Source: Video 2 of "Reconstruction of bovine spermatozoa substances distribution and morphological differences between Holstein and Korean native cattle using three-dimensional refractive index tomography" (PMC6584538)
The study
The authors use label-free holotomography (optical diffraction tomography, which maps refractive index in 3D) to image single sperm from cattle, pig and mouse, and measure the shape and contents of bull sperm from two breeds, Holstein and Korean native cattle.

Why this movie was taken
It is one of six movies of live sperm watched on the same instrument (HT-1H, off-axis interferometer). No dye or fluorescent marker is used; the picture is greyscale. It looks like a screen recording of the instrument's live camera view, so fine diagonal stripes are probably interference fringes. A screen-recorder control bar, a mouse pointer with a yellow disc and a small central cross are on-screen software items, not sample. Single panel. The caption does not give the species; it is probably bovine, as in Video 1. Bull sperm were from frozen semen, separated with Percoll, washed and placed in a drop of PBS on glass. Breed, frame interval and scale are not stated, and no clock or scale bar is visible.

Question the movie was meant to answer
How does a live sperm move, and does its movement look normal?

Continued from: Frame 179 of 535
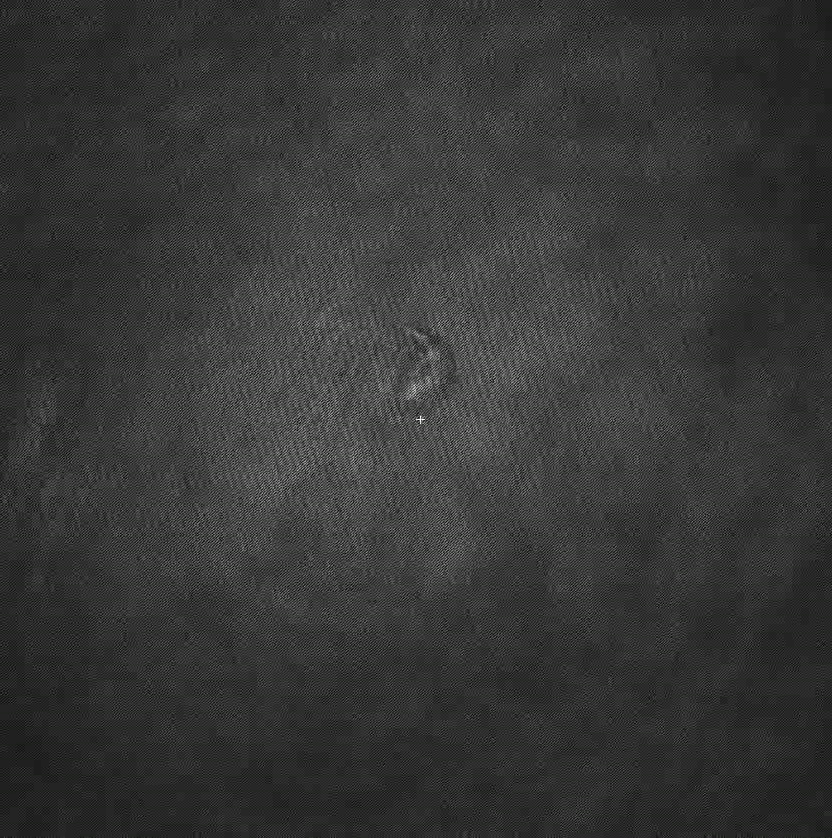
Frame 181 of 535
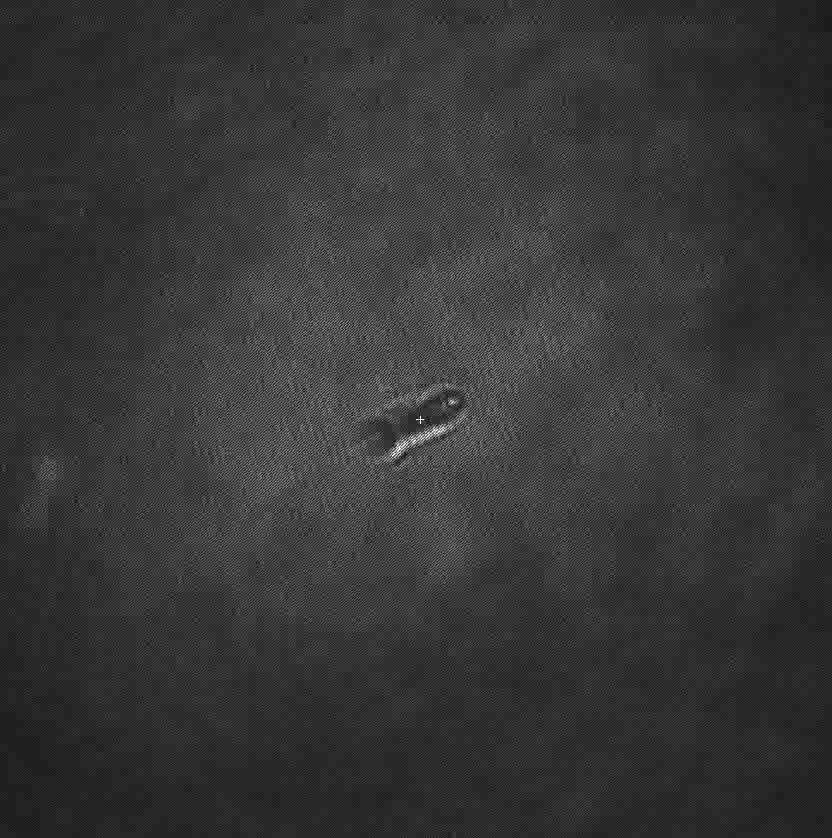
The sperm rolls out of its foreshortened pose and shows its folded form from the side. The compact crescent first becomes two roughly parallel bands joined by a rounded end, then a crisp, elongated body with that end still closed and the opposite end forked. The fork is where the backward-pointing head and the tail limb separate, and the bright spot at the closed end is the bend, where material runs partly along the light path. A faint tail continues from the forked end, first straight and then curving away, so the closed end is the front.

The first reshaping happens almost in place. In the next step the cell and the blurred reference shift the same way by similar amounts, so stage movement explains most of that jump, and refocusing may add sharpness. The curve along the tail is consistent with an active flagellum, but one view gives neither a travelling wave nor a beat rate.

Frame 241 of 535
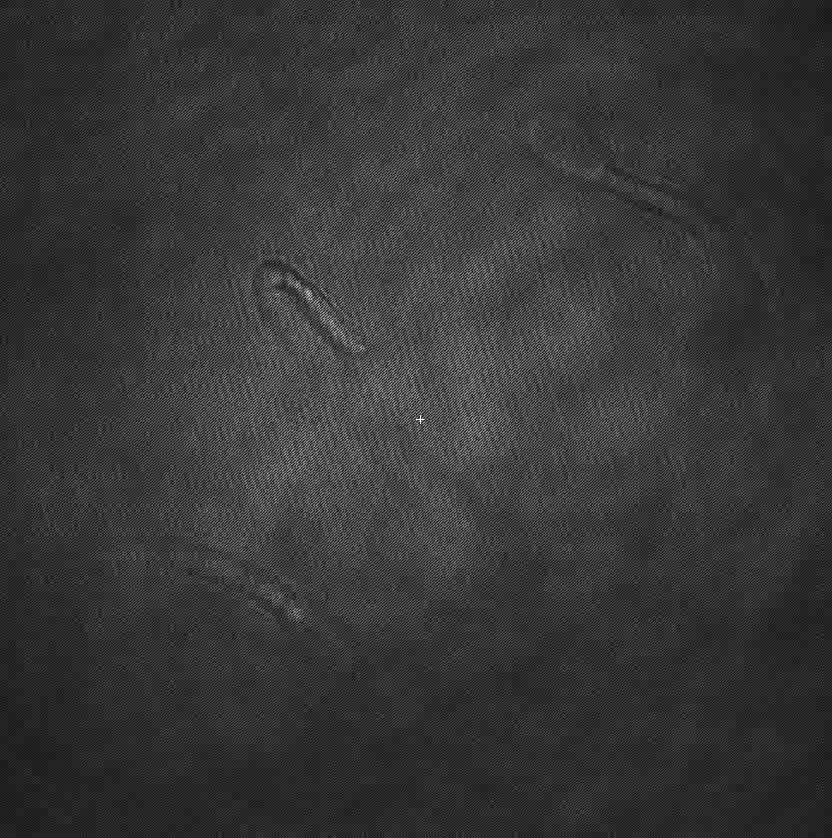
The folded sperm keeps swinging and rolling while normally shaped neighbours swim through. It passes from an open hook to a compact oval, to a blade with a round knob, to a broadside hairpin with head and trailing tail both clear, and back to a hooked blade. In the first of these views the tail behind it is a long, gently bent line. The cell never leaves the focal plane for long; the patchy stretches between clear views are video residue.

Several neighbours enter. Each has an oval or blade-like head at the front and a thin tail in line behind it, and they change places in different directions, which a stage move alone cannot explain, so they are probably swimming too. Their heads are some 80 units long where the folded cell measures 115 to 145 from head tip to bend, so the fold lies roughly half a head length behind the neck, within the midpiece. This contrast shows that the fold belongs to this cell and is not how every sperm here looks. With no fixed reference through the whole interval, net progress is not measured.

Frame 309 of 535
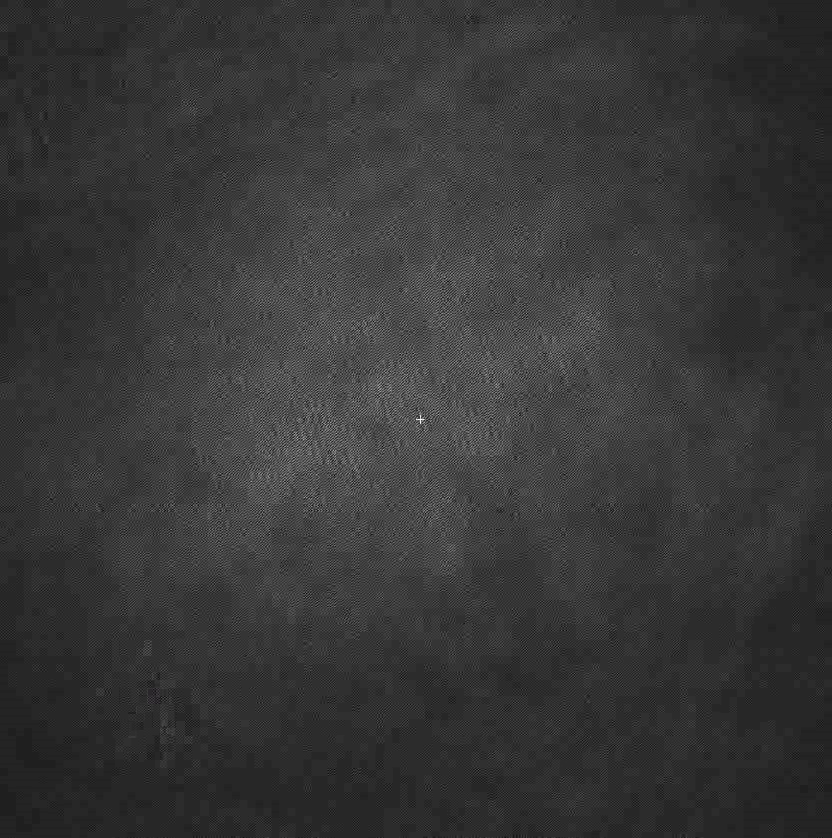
The folded sperm rolls through its familiar views while a straight neighbour overtakes it head-first, then stage movement nearly takes it out of the field. The folded cell appears end-on as a compact body with a thin tail, then as a hook, a crisp hairpin with a forked rear end, a hairpin with the tail leaving behind the head, and again a hooked blade. The bend is at the closed end each time, so the fold has lasted through many turns.

The neighbour gives a useful contrast: its head leads, and a thick midpiece and tail run back in line, straight at first and later as a broad, smooth curve. It crosses toward the field's edge while the folded cell shifts another way, so at least one of them is self-propelled. A rounder bend spread along the tail is what an ordinary stroke looks like; the hairpin is far tighter and does not relax.

Late in the interval the whole picture jumps, and both cells end near or beyond the edges. The folded cell is last seen clearly as a short crescent near the lower edge; the patch left there is video residue and no evidence that the beat stopped.

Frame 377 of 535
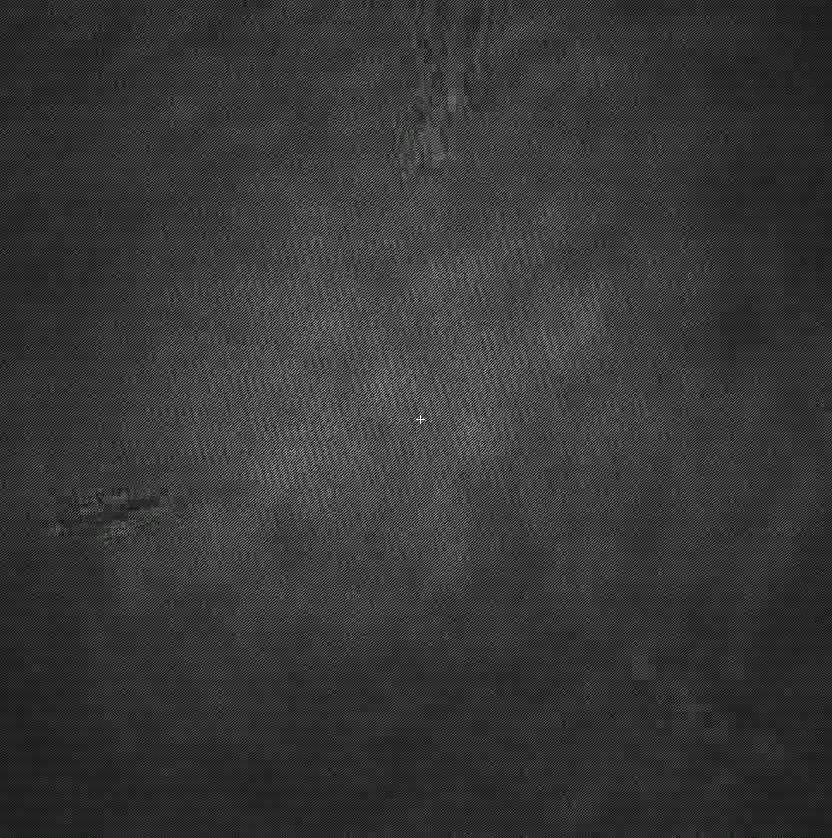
Two kinds of sperm swim side by side. The lower cell is folded like the earlier swimmer: a head and a tail limb meet in a tight hairpin, and it travels bend-first with its tail trailing behind. It may be the same cell back in view, since it appears near where that one was last seen, but the gap prevents proof. The upper cell has the ordinary layout, an oval head in front and a midpiece and tail in line behind it, and its tail shows a smooth, shallow bend when the head is face-on.

While a small ring-shaped body holds still, the lower cell advances about two head lengths one way and the upper cell about two head lengths the other. Neither a stage move nor uniform flow would separate them, so each is probably driven by its own flagellum. Both also roll: the lower passes through hairpin, blade, oval and blade again, and the upper through blade, pale oval head and blade, its tail swinging from oblique to nearly upright.

Motility is therefore shared by folded and straight cells. A travelling wave is still not resolved, so beat quality cannot be graded.

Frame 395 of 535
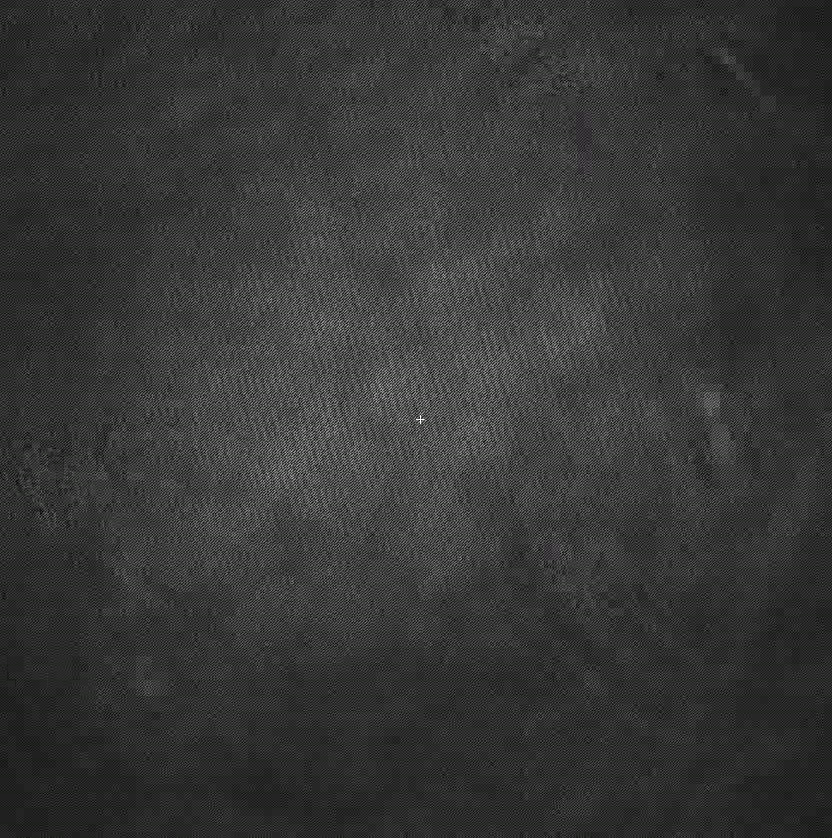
A third sperm swims into view, and the cells move independently. The newcomer is well out of focus, with a bright head in front and two fuzzy limbs trailing, probably the diffraction-widened edges of its tail. It climbs inward from the lower edge while the upper cell turns and the folded cell at the far side barely shifts, a pattern neither a stage move nor uniform flow would produce, so flagellar thrust is the best explanation.

The folded cell gives a good view of its flagellum: the head end is a short oval, and behind it a fine tail runs in two or three gentle bends. Bends spread along the tail in this way are what an active axoneme would show, though one view cannot prove that they travel. The upper cell keeps its head in front and its tail in line.

From about frame 390 the newcomer, the upper cell and a faint body entering at the opposite edge all shift the same way, so stage movement explains the newcomer's apparent sideways turn and its path should not be called curved. The patches left behind are video residue.

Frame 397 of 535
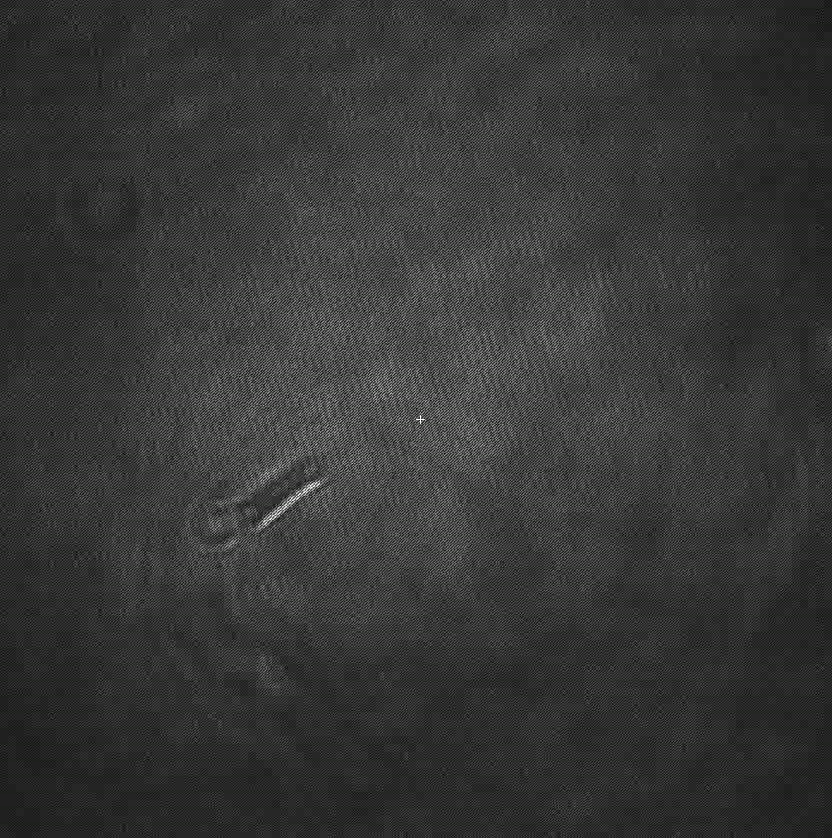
The folded sperm is brought back into the field and shows its shape well. A blurred crescent appears in one frame and is a crisp, dark-centred shaft with one bright edge in the next. The shaft is the head seen nearly edge-on, the paler rounded part at its end is the bend, and a faint tail curves away beyond the free end of the head. The cell thus still travels with its bend in front and its head pointing back, as it did at the far side of the field just before.

A faint lower body and the newcomer shift the same way, so a stage move explains most of the displacement and no swimming can be measured in this step. The sudden sharpness comes largely from a full refresh of the video picture, and the fixed textured patches vanish at the same moment, which supports reading them as residue. Rolling or a change of depth may contribute.

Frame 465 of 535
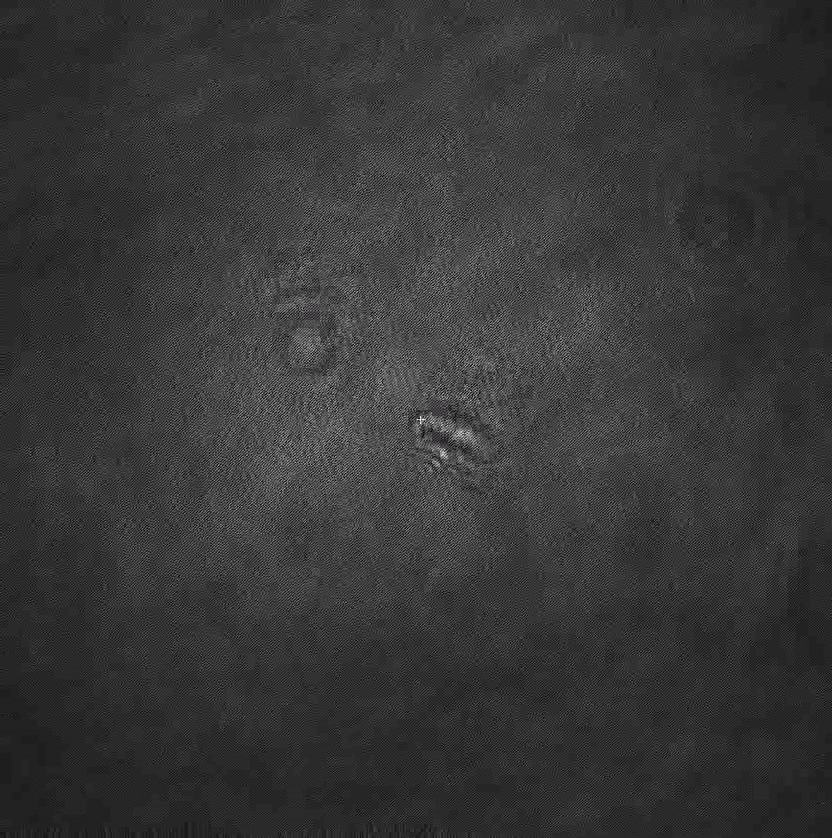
The folded sperm keeps swimming bend-first, and its gain can now be measured. The ring-shaped body and the faint lower body hold a constant spacing, so they are passive and their large steps are stage moves. Against them the cell advances about four to five head lengths in one overall direction, and it moves on even while both hold still. Flow would probably carry them too, so flagellar thrust remains the best explanation.

The path is a zigzag: the front swings to one side and back while the cell turns over, showing in turn an edge-on shaft, a broad open hook with the tail sweeping behind, a tight hairpin with a straight fine tail, and a V with the head on one arm and the tail on the other. The bend opens and closes somewhat between these views, so the fold may flex a little as the cell rolls, but it never straightens, and it leads each time. The head end is therefore carried round as a hook while the tail behind the bend does the work. The curves along the tail change between views, although a travelling wave is not resolved.

The cell ends as a compact banded body, tilted toward the viewer.

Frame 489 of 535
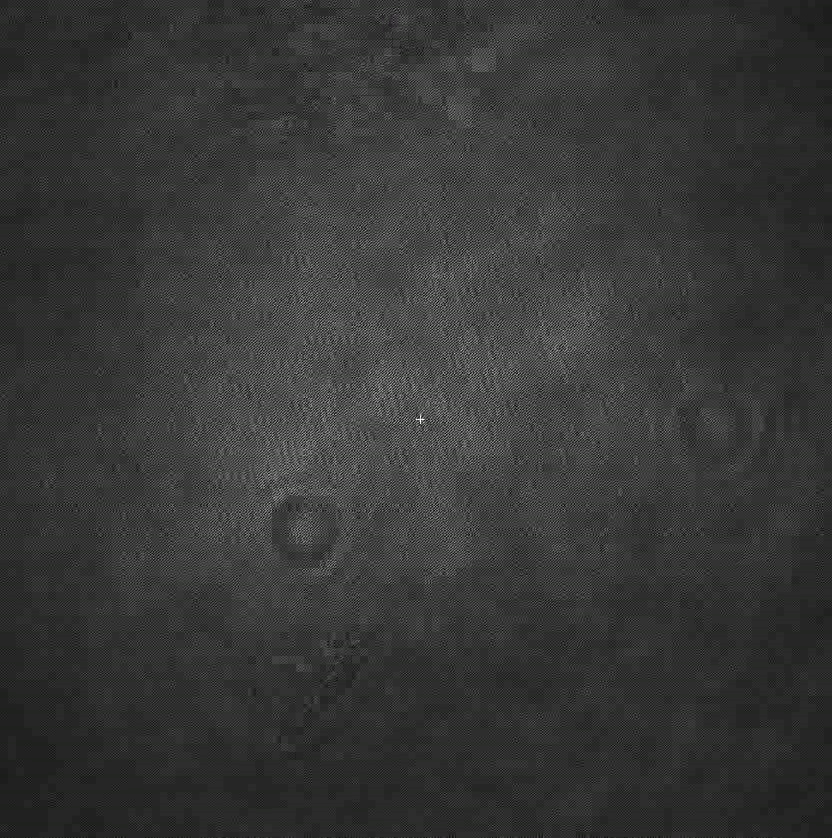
The folded sperm tilts back along the focal plane and swims on. The compact banded body opens into a crisp, elongated form with one closed, blunt end and one bright long edge, so the compact view was foreshortened. Both ring-shaped bodies shift the same way, so a stage move explains most of that displacement; against the nearer ring the cell gains less than in a full swing, closed end foremost.

A few frames later it is a narrow blade nearly at right angles to that heading, with its fine tail trailing from the rear. This is the other extreme of the same side-to-side swing, and the position continues the zigzag, so it is most likely the same cell. The textured patches before and after the blade are video residue; they do not mean that the cell left or stopped. Meanwhile a large blurred body with two trailing limbs, probably an out-of-focus sperm, enters at the upper edge.

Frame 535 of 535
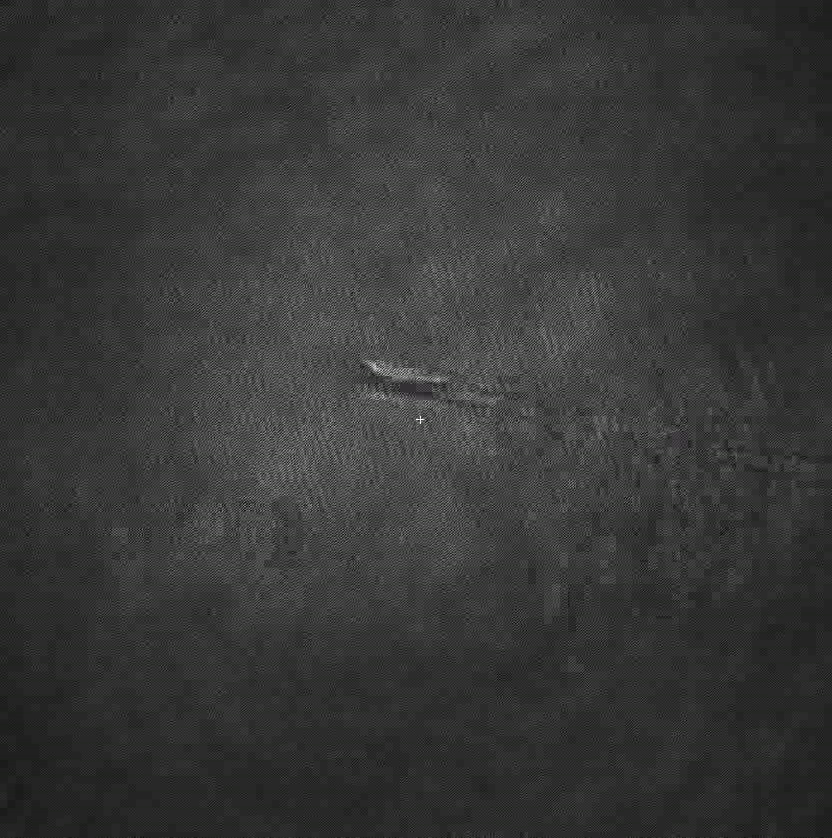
At least two sperm swim independently, and this is the movie's clearest evidence for it. While both ring-shaped bodies hold still, the blurred sperm from the upper edge curves down toward the farther ring as the folded cell moves steadily to the opposite lower corner. Stage movement and uniform flow cannot explain this divergence, so flagellar thrust almost certainly does. The folded cell alternates as before, from a small hairpin to a sharp blade with its tail trailing, and then fades near the edge as it tilts or changes depth.

A crisp blade then enters from the side and reaches the centre, helped by a stage move. It is about as long as a single head, and a nearly straight line runs several head lengths behind it. Part of that line is already present when the cell is at the edge, so it is a tail in line with the head rather than a fold, although video residue thickens it. This last cell therefore has the ordinary form, and the fold is a feature of one swimmer and not of the sample.

The movie thus establishes motility in both forms, but with no resolved flagellar wave, normal beating remains unproven.

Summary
Mammalian sperm, probably bovine here, swim with a 9+2 flagellum. From other work, dynein slides neighbouring microtubule doublets, anchoring turns sliding into travelling bends, and an out-of-plane beat can roll the cell. The tail is visible in many frames here, but its travelling wave is not resolved, so the motor is inferred from its effects.

The cell followed first is folded like a hairpin: its head points backward beside its own midpiece, and a thin tail of four to five head lengths trails behind the bend. Partly hidden by the recorder bar, it first changed pose more than it travelled (frames 1–21). By frame 89 it had gained about five head lengths on passive rings, swimming bend-first. Its front swung between two headings about every 26 recorded frames, so it looked alternately like a blade and a hook, through frame 301. From about frame 333 a folded cell, probably the same one, swims again, gains four to five head lengths on two passive bodies (397–457) and leaves toward a corner by frame 517. Other sperm (193–289, 337–385, 529–535) have the head in front and the tail in line, and move independently.

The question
The movie answers it largely. Live sperm move under their own power: a folded cell outpaces passive rings (frames 21–89, 397–465), folded and straight cells part while a ring holds still (337–361), and two cells diverge past stationary rings (489–535). Stage movement or uniform flow cannot explain these.

The main swimmer's movement does not look normal. It is vigorous and progressive, but it leads with a fold in the midpiece, carries its head backward and zigzags like a turning hook. Its neighbours look ordinary: the head leads and the tail follows in line. Rolling in itself is normal for progressive bull sperm (PMC8387022). Beat quality cannot be graded in any cell, because the frame interval is unknown, most pictures between full refreshes carry video residue, and no wave can be followed along a tail.

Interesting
First, the fold lasts. The same hairpin returns in every clear broadside view from frame 13 to 301 and again from 337 to 493, about half a head length behind the neck. I am confident of the fold and less sure of its cause. Midpiece reflex is a common bull sperm defect, often arising in the epididymis (PMC12371937); cold or osmotic stress during thawing and PBS washing is the other candidate. Comparing the same ejaculate before freezing, after thawing and after washing would separate them.

Second, a folded cell still swims well. In mice lacking ODF4, hairpin sperm have a still midpiece and a beating principal piece, and progress with the head behind (PMC9941515). The same split could work here: the hook opens and closes only slightly while the tail curves change. Confidence is moderate. High-speed imaging of the tail on both sides of the bend would test it.

Third, the zigzag is regular, with the heading returning about every 26 recorded frames. This fits a stiff hook rolling about its path, which could also let an asymmetric swimmer go straight on average. Confidence is fairly high for the rhythm and moderate for the cause. Fast 3D tracking at fixed focus, with straight cells as controls, would give the roll rate in seconds.

